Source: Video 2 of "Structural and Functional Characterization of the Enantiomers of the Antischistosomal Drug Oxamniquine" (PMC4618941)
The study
The authors separate the two mirror-image forms (enantiomers) of oxamniquine, determine crystal structures of each bound to the parasite sulfotransferase SmSULT, and test each form and the racemic mixture on Schistosoma mansoni worms in vitro.

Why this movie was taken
It belongs to the drug assay, in a set with a solvent (DMSO) control and the separate enantiomers. It films adult male worms (Puerto Rican strain, from mice) treated with racemic oxamniquine; the caption says 8 μg, apparently the 8 μg/mL dose. In the assay, 8 to 13 worms per dish were exposed for 30 min, washed, kept in drug-free medium at 37°C and observed daily under a stereomicroscope, for 3 weeks at low doses. Vitality was scored from motility, shape and opacity or darkening. Single view, no fluorescent marker or label. Day of filming, frame interval and scale are not stated. The text cites the videos beside the high-dose results, so the exact dose is slightly unsure.

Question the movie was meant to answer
How do the worms move and look after this treatment?

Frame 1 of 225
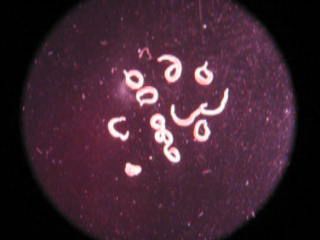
These are adult male *Schistosoma mansoni*, muscular flatworms that normally live in mesenteric veins. Circular, longitudinal and dorsoventral muscle under a syncytial tegument lets the body bend, shorten and extend, while the suckers at the front grip surfaces. The male's flattened body behind the suckers folds ventrally into the canal that holds a female. Oxamniquine is known from other work to be a prodrug: the parasite's sulfotransferase, SmSULT, adds a sulfate that makes it unstable and reactive, and the product alkylates DNA and other macromolecules. Killing is therefore expected to be slow, developing over days after the brief exposure. The movie asks whether racemate-treated worms still move and keep their shape.

About a dozen worms lie in a loose group, most curled into rings, often with a narrow end projecting, probably the anterior. Two are extended in shallow curves, several lie looped together, and one is bunched into a compact mass. The bodies look continuous, with no obvious rupture. The curling implies bending along one side, but untreated males also coil in culture, so a single still cannot separate ordinary posture from sustained contraction or paralysis. The worms look pale under this lighting, which limits judgement of darkening; motility must come from later frames.

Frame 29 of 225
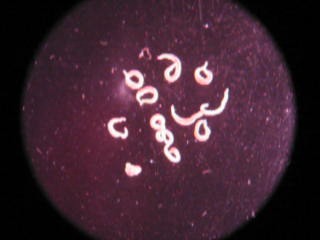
The worms can still contract and relax muscle, but over this stretch they use it sparingly and locally. The clearest case is the C-shaped worm at the edge of the group. Its mobile lower end first swings outward over the opening frames, perhaps finishing the release of a bend made before filming began, and rests extended. It then turns back and, in the last few frames, tucks inward, while its opposite tip begins to shift as well and the mid-body stays put. Fine particles drift in the medium, but flow would not easily send one end of a worm out and back while its middle stays fixed, so this is probably active body-wall muscle: longitudinal muscle shortening along the inner side, then relaxing.

Where the two extended worms meet, one worm's end flattens its curve and slips slightly past the hooked end of the other. Most of the coiled worms and the compact one keep their posture and place, with no travel across the dish. At least one worm is therefore alive and not fully paralysed. The stillness of the others could be drug-induced weakness or an ordinary pause; this segment alone cannot separate them.

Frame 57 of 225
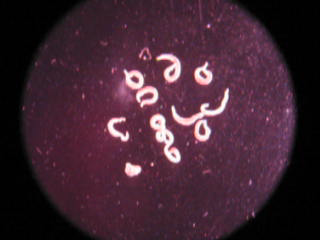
The C-shaped worm completes a bend and its reversal, so it can both contract and release its body-wall muscle. Its mobile lower end first curls tightly inward, almost closing the C, holds briefly, then opens more gradually until it is reached out again with the same kink near the tip that it had before the stroke. The opposite tip shifts a little as the curl begins, while the middle of the body serves as a fairly steady base. This return stroke strengthens the case for active movement over drift: the longitudinal muscle on the inner side probably shortens, then relaxes while the opposite side, and perhaps circular muscle, straightens and lengthens the end.

The free tip of one ring-shaped worm also shifts and protrudes slightly late on, a hint of weaker local activity. The other rings, the looped worms and the compact one barely change posture, and none travels. Motility is therefore preserved but uneven across the group, and no worm visibly loses body integrity. Whether the quiet worms are drug-weakened or simply resting remains open.

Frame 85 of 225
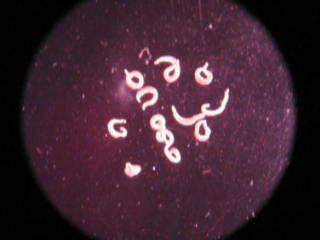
The C-shaped worm starts its bending cycle again, so its neuromuscular system can contract more than once. Its mobile end stays extended and nearly still for most of the interval, then snaps inward within the last few frames, turning the C into a near-closed hook. The opposite end starts to bend inward a few frames ahead of that snap, so both ends take part. A long hold, then a quick curl, suggests a burst of motor drive to longitudinal muscle on the inner side at both ends, rather than a twitch of one tip.

The neighbouring ring, whose tip only hinted at movement before, now clearly opens: its free end extends away and widens the gap in the ring, then largely holds. The looped worm above lowers its arched free end while its other, narrow end begins to slide out where the body crosses itself, so the loop is being rearranged as well. These slower changes show that activity is not confined to one worm, and that some coiled postures are reversible rather than locked contractions. The compact worm alters its outline slightly, but most others hold still and none travels, so movement remains local.

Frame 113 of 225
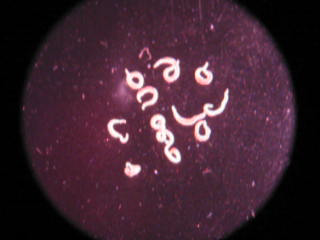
The C-shaped worm finishes a second bend-and-release cycle, so its muscle relaxes as well as contracts. Its mobile end curls a little tighter and holds, then opens substantially in one quick step and goes on extending gradually, ending reached out with a hooked tip, much as after the first cycle. The early release is faster than the slow relaxation I suggested before; longitudinal muscle on the opposite side may help pull the end open, with circular muscle perhaps lengthening it. The same stroke recurring against a still mid-body suggests patterned motor output, though two cycles are too few to call it a rhythm.

The looped worm keeps rearranging: its free end droops farther and its other, narrow end now projects clearly past the point where the body crosses itself, so this worm probably slides along its own loop. The hooked end where the two extended worms meet bends a little more. The opened ring keeps its new shape, and most other worms hold posture without travelling. Activity thus remains concentrated in one animal, with no visible sign of it tiring over this short span.

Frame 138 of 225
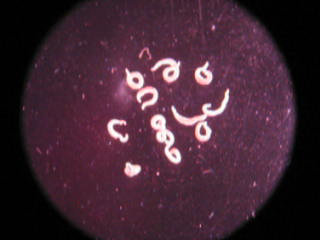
The C-shaped worm enters a quiet phase. After its second release, the mobile end keeps its extended, hook-tipped posture, with only slight adjustment at the tip, and no third inward curl has yet formed. Its opposite end, which also moved during the earlier strokes, dips slightly at the tip toward the end of the interval, so motor drive reaches both ends. Pauses between strokes fit the intermittent bursts suggested earlier, and a pause this short is not evidence of fatigue or paralysis.

The ring below the extended pair, quiet until now, pulls its pointed end inward within a few frames, narrowing its central gap, then slowly lets it out again. This brief tuck shows that another coiled worm can contract and relax, only less often.

The looped worm moves more slowly: its free end reaches outward and down while its loop becomes rounder and a little tighter. Circular muscle squeezing that end longer, or longitudinal muscle relaxing, could produce the reach. The hooked end between the two extended worms also shifts a little. The remaining rings and the compact worm change little and keep their place. Muscle function therefore persists in several animals, as small local adjustments without travel.

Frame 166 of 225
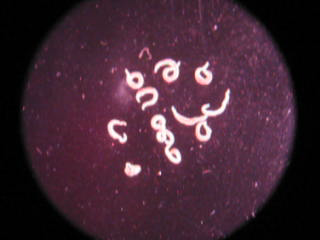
The C-shaped worm's pause ends with a third bend-and-release cycle, so its motor system still drives the same stroke at full reach. The opposite end bends inward first; a few frames later the mobile end quickly curls into a tight hook, holds only briefly, then uncurls progressively until it is nearly as extended as before. The three inward strokes are spaced about 54 and 59 frames apart, which strengthens the case for patterned motor output. Because the two ends act in sequence in the second and third strokes, the drive probably spreads along the inner longitudinal muscle rather than arising in one tip, though three cycles in one animal cannot establish a pacemaker.

The looped worm reverses its slow reach: its free end draws back and bends more steeply downward around the loop, probably through longitudinal shortening on the inner side. The previously opened ring adjusts only slightly. The ring that tucked its end earlier has extended it again, up to the neighbouring extended worm.

The other rings, the extended worms and the compact one largely keep their posture. Activity is therefore sustained but still local, and without the control the stillness of the rest cannot be assigned to oxamniquine.

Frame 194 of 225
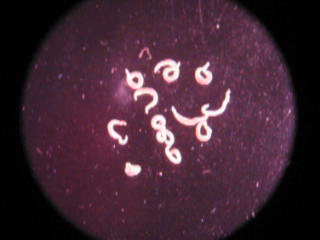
The worm that had opened from its ring now unbends further, so even a quiet, curled male can still relax a broad curl. Beside its neighbouring coil, it widens from a narrow C into a broad hook: both ends move outward, the lower one farthest, and the distance between the tips roughly doubles, mostly over about 20 frames in the middle of the interval. The body keeps about the same length and width as it opens. That points to straightening rather than elongation: the inner longitudinal muscle probably relaxes while the outer side holds or shortens, without a squeeze from circular muscle being needed. Unlike the edge worm's quick inward curls, this is a slow opening.

The C-shaped edge worm is between strokes: its mobile end finishes extending and then rests, as after its earlier cycles. The looped worm's free end and the hooked end at the extended pair barely shift. The ring below the pair now touches the adjacent extended worm with its pointed end. The other coils and the compact worm nearly hold posture, and none travels, so movement remains local and unevenly shared.

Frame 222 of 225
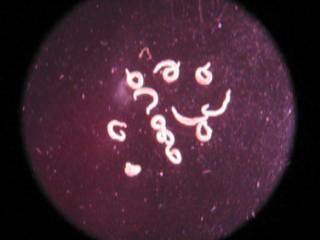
The C-shaped worm fires a fourth inward stroke, about 62 frames after the third, so its motor output continues nearly to the end of the movie. The opposite end dips first; the hooked end then tucks, curls fully inward within a few frames, holds for about ten, and starts to uncurl, while the mid-body again acts as a steady base. The similar depth of curl argues against marked fatigue over this span, although the gaps between strokes have lengthened slightly, from about 54 to 59 to 62 frames. Recurring bursts to the inner longitudinal muscle, reaching both ends, are the likely cause, though their neural source is unknown.

The recently opened neighbour keeps its broad hook with only a small shift at its lower tip, so its relaxation lasts rather than rebounding. The looped worm's free end reaches slightly outward.

The other coils, extended pair and compact worm stay in place. Overall, some treated males clearly retain motility and visible body integrity, but movement is local and mostly slight. Whether oxamniquine caused that restraint needs the DMSO control and later days.

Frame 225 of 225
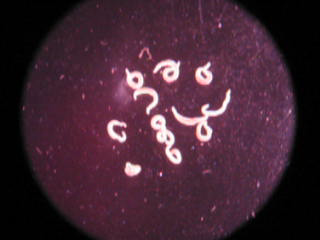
The C-shaped edge worm is releasing its fourth stroke as the movie ends. Over these three frames its tightly curled lower end opens step by step, with the tip swinging out from inside the C while the mid-body and opposite end stay still. The inner longitudinal muscle is probably relaxing, perhaps with help from the opposite side. The movie stops before full extension, so only the start of this recovery is visible, but it begins much as the earlier releases did.

The opened neighbour keeps its broad hook, and the other worms hold posture. So at the time of filming, the racemate-treated males were neither all immobile nor visibly disintegrating: one bends repeatedly, a few adjust slowly, and most barely move. Slow killing by SmSULT-activated oxamniquine could be compatible with this picture, but without the day of filming or the control alongside, the movie alone cannot show whether these worms are weakening, unaffected or recovering.

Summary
Adult male schistosomes change shape by working longitudinal, circular and dorsoventral muscle against a nearly constant tissue volume. Oxamniquine is known to need sulfation by SmSULT before it damages macromolecules, and in other work it takes up to about 14 days to kill adults in vitro [PMC9323829], longer than a clip like this probably spans.

From frame 1, most worms lie curled, two are extended and one is compact. The C-shaped worm swings one end outward early on, then repeatedly curls and releases it: the inward strokes are fastest near frames 31, 85, 144 and 206, with the fourth still releasing at 225. The opposite end bends too, a few frames earlier in the last three strokes, while the mid-body stays steady, so this is probably active muscle work rather than drift.

The neighbouring ring opens slightly by frame 85 and straightens into a broad hook by 194 without visibly lengthening. The looped worm pushes out its hidden second end from about frame 66, reaches with its free end by 138 and partly withdraws it by 166. The ring below the extended pair tucks its end at 120–124 and slowly lets it out. Two other rings gradually tighten. None travels.

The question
The racemate-treated males retain some motility, but it is local and uneven: one worm bends repeatedly, one ring opens, one tucks, and a few adjust slowly. Most remain curled. Bodies appear pale and continuous, without obvious rupture or darkening, although lighting and resolution limit judgement of opacity and the tegument. They are not all paralysed or dead when filmed.

Beside the DMSO movie their restraint is plain. Control males mostly lie open, sweep, coil and reopen, and stretch; about 11% of the worm area changes within 5 frames, against about 2% here. Over the movie, control worms sweep about 3.3 times their own area, against 1.4. This fits reduced movement after oxamniquine, but each movie is one dish, and filming day and frame interval are unstated, so it does not prove the cause.

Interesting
First, the C-shaped worm's strokes recur after 54, 59 and then 62 frames, with both ends taking part. This could reflect patterned motor output, or attempts to move while the mid-body is held. I am confident of the recurrence but not of a pacemaker, nor that the slight slowing means fatigue. Longer timed recordings of treated and DMSO worms, with serotonergic or cholinergic drugs, would test it.

Second, the R-enantiomer dish is also quiet (about 3% change in 5 frames), while the S-enantiomer dish moves about as much as DMSO, through a few very active worms. The 8 μg racemate would carry 4 μg of each form, so the R form may account for the quiet here. For a related derivative, the R form killed more worms than the S form [PMC7454593]. Confidence is low with one dish each; matched, timed replicates with both forms would test it.

Third, activity differs greatly between worms in one dish. Uneven drug uptake, SmSULT activity or prior health could explain this, but so could chance pauses. The ring's lasting opening shows that a curled posture can be reversible, while the compact worm stays bunched, perhaps contracted, injured or viewed end-on. Tracking individuals daily with gentle touch, viability dyes and measurement of drug adducts would separate these.

